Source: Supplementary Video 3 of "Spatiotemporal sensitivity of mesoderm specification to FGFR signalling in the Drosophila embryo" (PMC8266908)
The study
The authors built Opto-htl, the cytoplasmic part of the FGF receptor Heartless fused to CRY2-mCherry and anchored to the membrane. Light at 488 nm makes CRY2 cluster, which is designed to switch on the receptor without ligand. They use it to test what Heartless signalling does in the mesoderm, and when and where.

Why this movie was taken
It is the light condition of a hatching assay, to be compared with embryos of the same genotype kept from 488 nm light and with illuminated wild-type embryos. twi::Gal4 drives Opto-htl in the mesoderm. About 20 whole embryos, in four columns and five rows, are filmed together on a bright-field stereomicroscope at 25 °C, from stage 5, under constant light (1 mW at the sample plane, measured at 488 nm). No fluorescent marker is shown; contrast is transmitted light only. The printed clock runs from 00:00 to 29:54, apparently hours:minutes, about 6 min per distinct frame. No scale bar is given.

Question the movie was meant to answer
How do these embryos develop under constant illumination, and does each one hatch, and if so when?

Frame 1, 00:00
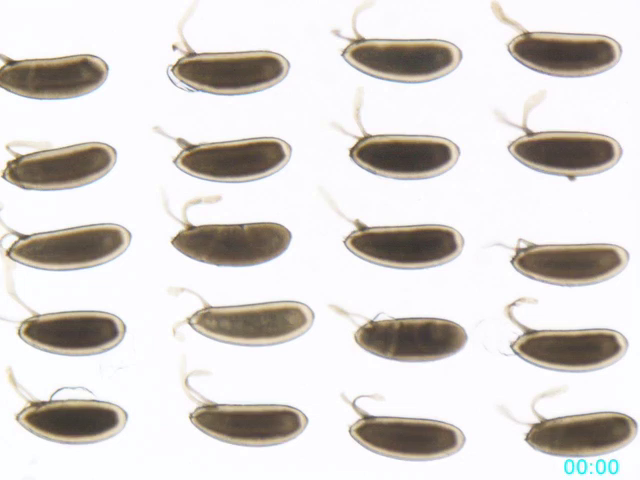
Each fly embryo is still inside its eggshell, anterior toward the paired dorsal appendages and ventral on the more convex side. Most are at the blastoderm stage: a smooth, clear rim of peripheral cytoplasm and forming or newly formed cells surrounds the opaque yolk. The batch is not fully synchronous. A few embryos, clearest in the fourth row, third column, already have transverse folds, the anterior one probably the cephalic furrow, so they have begun gastrulation. One embryo in the fourth row is pale and mottled inside, but it has the same continuous rim, so it has probably reached blastoderm like the others, with less opaque yolk.

Normally, Twist-expressing ventral cells invaginate as mesoderm. The ectoderm supplies the FGFs Pyramus and Thisbe, and Heartless, acting through Dof and Ras/MAPK, helps the mesoderm spread dorsally. Later, localised signalling helps specify heart and muscle precursors.

Here twi::Gal4 should supply Opto-htl throughout the mesoderm, and continuous light should cluster it without regard to where or when ligand is present. The test is whether embryos tolerate this loss of pattern. Hatching is a demanding readout, since the larva needs working muscles and nerves to break out; at 25 °C, wild type would be expected to hatch roughly 18–20 h from this stage. Bright field cannot show receptor activity, and no effect of light is visible yet.

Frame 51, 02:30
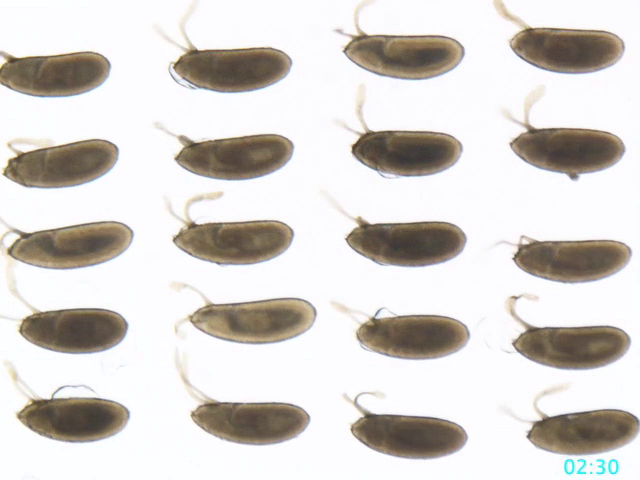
The embryos have gastrulated and extended their germbands, carrying the posterior body around onto the dorsal side toward the head. Each embryo moves fast once it starts: the clear blastoderm rim disappears and transverse folds come and go within roughly half an hour, as cells fold inward and the layer around the yolk is remodelled. Start times differ, from before the movie to about 01:15 in the third row, first column. By 02:30 change is slow, and several embryos show a dorsal notch behind the head, probably the front of the extended germband. Extension in wild type is driven largely by ectodermal cell intercalation.

The pale fourth-row embryo folds at about 00:55 and reorganises like its neighbours, so its light yolk does not mark a developmental failure.

Light has not visibly blocked these movements. That is a weak test, because *heartless* mutants also invaginate and extend; mesoderm spreading, where Heartless acts, is hidden here, and Gal4-driven Opto-htl may still be accumulating.

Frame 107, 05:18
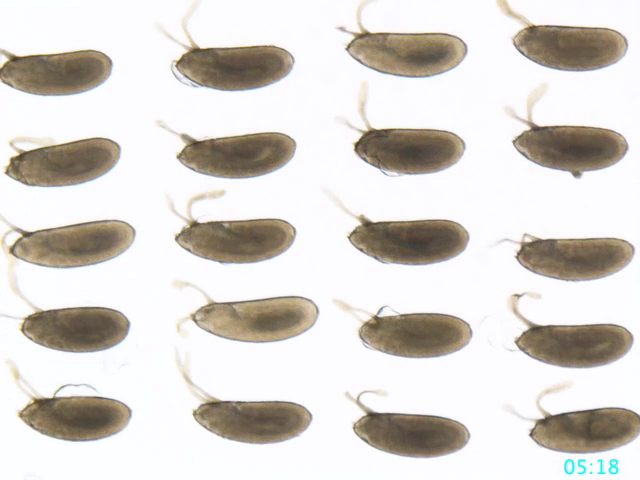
Most embryos appear to be in the slow extended-germband phase, when wild-type tissues divide, segment and become specified more than they change shape. A pale tissue layer still wraps the posterior end and continues along the dorsal side, so retraction is not clear in most of the batch. The sharp groove behind the head softens over about 03:00–04:30, the head looks more lobed, and in the palest embryos the dark yolk now lies mainly in the posterior half, probably displaced by growing and rearranging tissue.

The last embryo of the fifth row differs: from about 03:54 a dark transverse cleft crosses its trunk and persists. It may be retracting its germband early, or it may be folding abnormally.

In wild type, this is when localised Heartless signalling helps choose heart and muscle progenitors from the dorsal mesoderm. Uniform Opto-htl activity could therefore misassign cells now without altering the outline, so the normal-looking majority says little yet about muscle.

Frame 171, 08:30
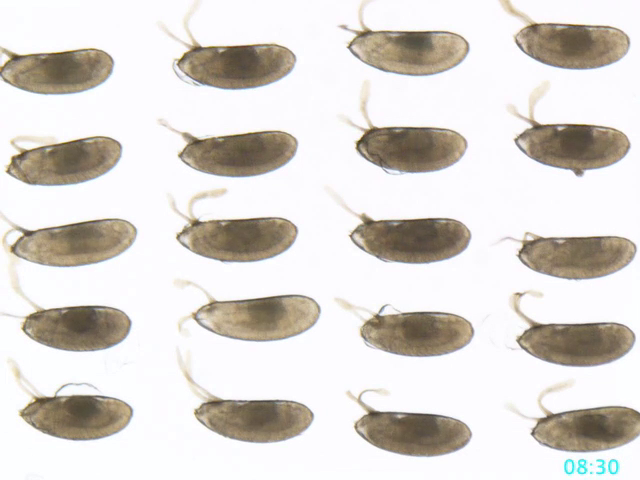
The embryos retract their germbands, drawing the posterior body from the dorsal side back to the tail end. The palest show it best: between about 05:50 and 07:00 their yolk stops lying as a posterior streak under the folded-over germband and comes to lie dorsally. A clear gap opens under the eggshell behind the head, as early as 05:51 in the second row, fourth column. Timing fits wild type, where retraction depends on amnioserosa and ectoderm cell-shape changes.

Change then slows. By 08:30 many embryos have a compact, sharp-edged yolk mass mid-dorsally, probably exposed beneath the amnioserosa as the midgut encloses it and dorsal closure begins; neither tissue is resolved.

The last fifth-row embryo loses its cleft by about 06:54 and now also has concentrated yolk, though irregular and deeper, so the cleft was not a lasting block.

Constant light therefore has not prevented retraction in most embryos. In wild type, Heartless also supports migrating midgut muscle founders, so gut and muscle defects could still be hidden.

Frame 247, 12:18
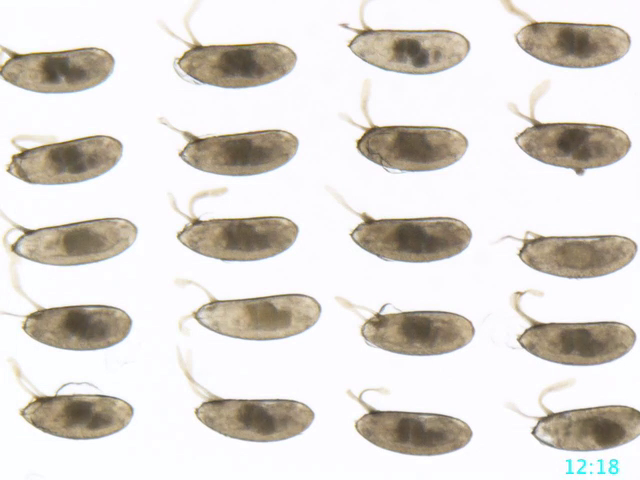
The embryos enclose their yolk in the midgut and then begin to divide that gut into chambers. From about 09:00 to 10:30 the yolk leaves its dorsal position and becomes a compact central mass, while the clear dorsal gap behind the head disappears in most embryos, consistent with dorsal closure and head involution. From about 11:00, clefts cut the yolk into lobes, clearest by 12:18 in the first row, third column.

In wild type, visceral mesoderm makes these constrictions at positions set by Hox genes and Dpp/Wingless signalling. Mesoderm under constant light has therefore probably still formed working visceral tissue in many embryos, the first visible evidence here of a mesoderm-dependent function. It does not show that body-wall muscle or heart is normal.

Division is unequal: the third-row, first- and fourth-column embryos keep a single block, perhaps through delay. The last fifth-row embryo keeps a mainly posterior mass, and a clear space opens under the eggshell ventral to its head, suggesting abnormal shape.

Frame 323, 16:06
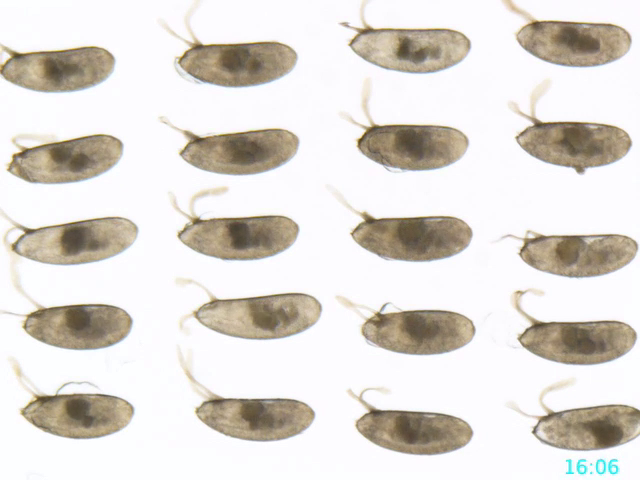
The embryos go on dividing their midguts into unequal lobes, but most do not stretch and coil the gut as control embryos do. The pale fourth-row embryo shows division best: a transverse cleft opens by 12:57, and by 16:06 the gut forms several offset lobes. The third-row, first- and fourth-column embryos also divide, between about 13:00 and 14:12, so their visceral mesoderm can constrict the gut, though late.

Many embryos, however, still hold a large anterior yolk mass with smaller lobes behind it. In the companion movies of unlit siblings and of embryos that appear to be the illuminated wild type, yolk at this age spreads into arcs and rings farther back; the darkest yolk centres about 0.59 and 0.57 of the way from head to tail, against 0.50 here. Uniform Opto-htl signalling therefore probably impairs gut elongation or later shaping. Misguided longitudinal gut-muscle founders, which normally follow Pyramus and Thisbe (PMC3634451), could contribute, but no muscle is seen. The last fifth-row embryo keeps one mainly posterior mass, although the clear space by its head shrinks.

The pale embryo starts to shift between successive frames from about 13:30–14:00, earlier than the rest, probably through gut or body-wall contraction, which 3-min sampling cannot separate. No air-filled tracheae are evident, and none has hatched, which is not yet late.

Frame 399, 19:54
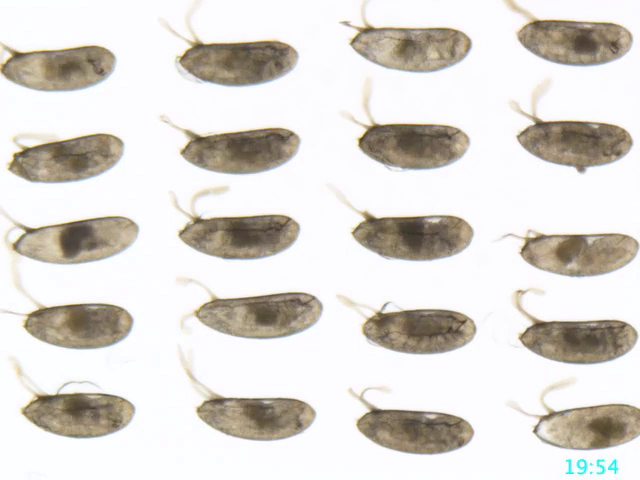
Most embryos begin to move and fill their tracheae with air, two late steps toward becoming a larva. Between about 16:00 and 19:00 most start shifting from frame to frame, probably as muscles contract. Long, dark, branching lines then appear along their sides, air standing out against tissue: a few embryos show them around 17:20–18:00, and many more by 18:39–19:15. The fourth-row, third-column embryo shows a branched network, and the third-row, second-column embryo a long main trunk.

Tracheae are ectodermal, yet filling is also a test of the driven tissue: embryos with badly formed somatic muscle fail to gas-fill, whereas loss of particular visceral or body-wall muscles does not stop it (PMC4736026). The many filled embryos therefore probably have a substantial mass of body-wall muscle, even if it is mispatterned.

The third-row, first- and fourth-column embryos and the last fifth-row embryo show no clear filling, and trunks are not clear in the first-row or fourth-row, first-column embryos either. Delay or poorer muscle could explain this. The third-row pair also keep a dominant anterior yolk block, and the last fifth-row embryo shows no movement.

None has hatched by 19:54. In the companion movie, unlit siblings fill at about 16:45–18:20, the first breaks out at about 18:15, and about half have left by now. The illuminated batch is therefore slightly late in filling and already behind in hatching.

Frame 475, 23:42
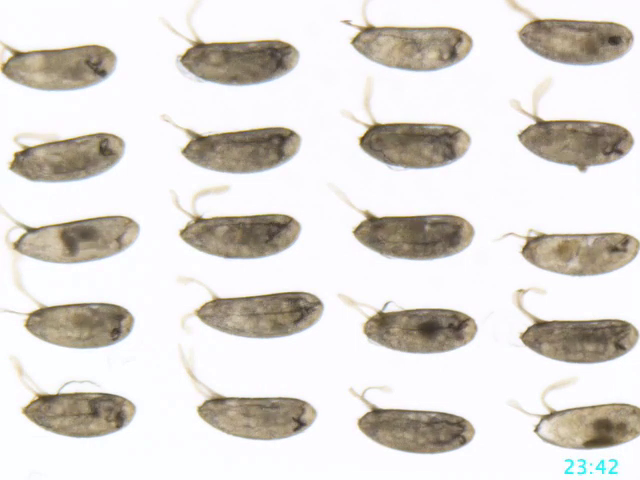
No larva has hatched by 23:42, although most have matured past tracheal filling. In the companion movies, nearly all unlit siblings leave their shells between about 18:15 and 21:51, and most embryos in what appears to be the illuminated wild type also hatch. So this is failure to hatch, or severe delay, and neither genotype without light nor light alone readily explains it. Most embryos use up or spread their remaining yolk along the gut: in the fourth-row, second-column embryo the dark block breaks up and clears between about 21:48 and 23:42.

Dark strands at the tail thicken gradually in many embryos. The third-row, first- and fourth-column and the fourth-row, first-column embryos show them without clear air-filled trunks, so bunched tracheae alone are a poor explanation; urate in the Malpighian tubules is more likely, but bright field cannot identify them. In the last fifth-row embryo, a dark pool separates from the gut yolk along the ventral side at about 20:30–21:10, perhaps yolk leaking from a failing gut.

Movement increases in most embryos, and tracheal trunks change course, as in the first fifth-row embryo by 23:42, so they are not paralysed. Hatching needs coordinated, forceful contraction, so misassigned muscle under uniform Opto-htl signalling is plausible.

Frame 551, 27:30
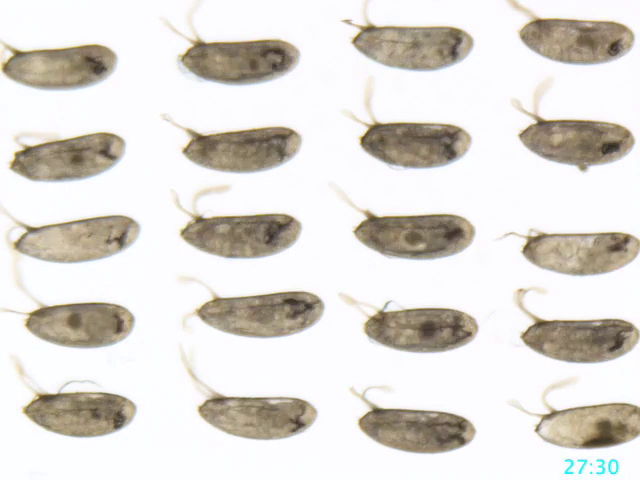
Nineteen embryos stay alive and keep moving inside their shells, but none hatches by 27:30, more than 5 h after nearly all unlit siblings in the companion movie have left theirs. That makes failure to hatch much likelier than delay. Movement is stronger than during tracheal filling in most embryos, while the third-row, fourth-column embryo moves least. Tracheal trunks and the dark tail strands keep changing course: in the second-row, first-column embryo a tail clump gives way to a long trunk by 24:57, then shifts again. Muscle, body-wall or gut, therefore probably still contracts, so total paralysis is unlikely. Weak, missing or misplaced body-wall muscles could twitch yet fail to drive the coordinated push that tears the shell.

Yolk use continues. The third-row, first-column embryo keeps its block until about 25:36, then clears it by 26:51, so its gut was slow rather than permanently stalled. Clearing within about an hour suggests that gut contractions spread the yolk as well as digestion consuming it. Small round remnants persist elsewhere, as in the fourth-row, first-column embryo.

The last fifth-row embryo is the exception: it keeps its dense posterior-ventral yolk, shows no air-filled tracheae and has never visibly moved, so it is arrested and probably dead.

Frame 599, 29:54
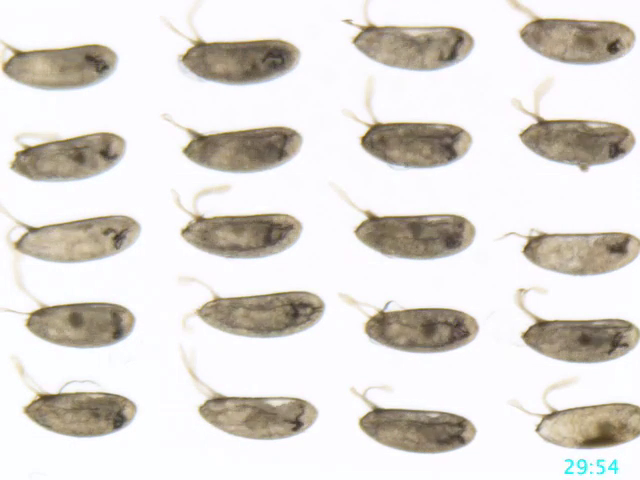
None of the 20 larvae breaks out of its shell by 29:54, about 30 h into filming, so nearly all of this batch finishes late-stage but unhatched. Most embryos still shift inside the shell, although the fourth-row, second-column embryo, the earliest and one of the most active, becomes much quieter after about 29:00. A round yolk remnant comes into view late in the fourth-row, fourth-column embryo, and the one in the third-row, third-column embryo ends nearer the dorsal side, so the gut or body is probably still contracting or rolling.

Two bodies clearly pull away from the dorsal shell. The gap in the fifth-row, second-column embryo is largest at the end, and another opens in the first-row, third-column embryo at about 29:10 and varies from frame to frame. That variation fits contraction or buckling better than steady shrinkage, but fluid loss in a failing embryo remains possible. The last fifth-row embryo keeps its posterior-ventral yolk and stays motionless.

In other work, activated Heartless throughout the mesoderm produces excess heart and muscle progenitors. The companion movies show nearly all unlit siblings hatching, and most of the apparent illuminated wild type too, so the failure needs Opto-htl and light together. Mispatterned muscle too weak or uncoordinated to open the shell is therefore the leading explanation, but muscle itself is unseen.

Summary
Twist-driven Opto-htl should make light activate Heartless signalling throughout the mesoderm, where it is normally triggered locally by ectodermal Pyramus and Thisbe. Bright field shows only the resulting anatomy and movement.

The embryos begin mostly as blastoderms (00:00), gastrulate and extend their germbands by about 02:30, and in most cases retract them between about 05:50 and 07:00. They enclose the yolk in the midgut by about 10:30, with signs of dorsal closure and head involution. From about 11:00 most divide the gut into lobes, work that in wild type needs visceral mesoderm, so this tissue probably forms and functions. The yolk then stays in a large anterior block instead of spreading into the more posterior coils seen in controls. Most embryos begin to move at about 16:00–19:00 and fill their tracheae between about 17:20 and 19:15, which in other work requires differentiated somatic muscle (PMC4736026). Later most disperse or use up their yolk and move more strongly. None leaves its shell by 29:54. The last fifth-row embryo looks abnormal early, retains its yolk and never visibly moves.

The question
Under constant light, most of these embryos complete the visible steps of embryogenesis and mature late features, but none hatches: all 20 remain in their shells at 23:42 and 29:54, so there is no hatching time to report. In the companion movie, nearly all unlit siblings hatch between about 18:15 and 21:51, so this is failure rather than modest delay, although the movie cannot exclude hatching after 30 h.

The movie answers the descriptive question clearly. With the companions it also narrows the cause: the genotype hatches without light, and most embryos in what appears to be the illuminated wild-type movie hatch too, so failure needs Opto-htl and light together. That fits Heartless activation. Which tissue fails stays open: filled tracheae and movement argue against a gross lack of muscle in most embryos, leaving mispatterned, weak or uncoordinated muscle, or gut and heart defects, as candidates. The frames at 05:18 and 16:06 show the preceding development; muscle and heart remain unseen.

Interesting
1. Dark strands gather at the tail of most embryos by 23:42 and thicken by 29:54, including some with no clear air-filled trunks. Urate in the Malpighian tubules, building up in a larva that cannot leave, is therefore likelier than bunched tracheae alone. I am sure of the strands, not their identity. Dark loops also appear near the tail in the apparent wild type before hatching. Polarised light would reveal urate crystals; a tracheal reporter would test bunching.

2. The gut is shaped differently under light: at about 14–16 h its darkest yolk centres half-way along the body, against about 0.57–0.59 in the two control movies. Progress is also uneven; the third-row, first-column embryo holds its block until about 25:36 and clears it by 26:51. Impaired longitudinal gut muscle is a possible cause, with low confidence. Visceral-muscle markers would test this.

3. Tracheal filling and movement separate grades of outcome: most embryos fill and move strongly, a few move without clear trunks (the third-row, fourth-column embryo least), and the last fifth-row embryo does neither. Different muscle mass could explain the grades, but so could delay. A muscle reporter with calcium imaging in the same embryos, and manual removal of the shell to see whether larvae crawl, would distinguish these.

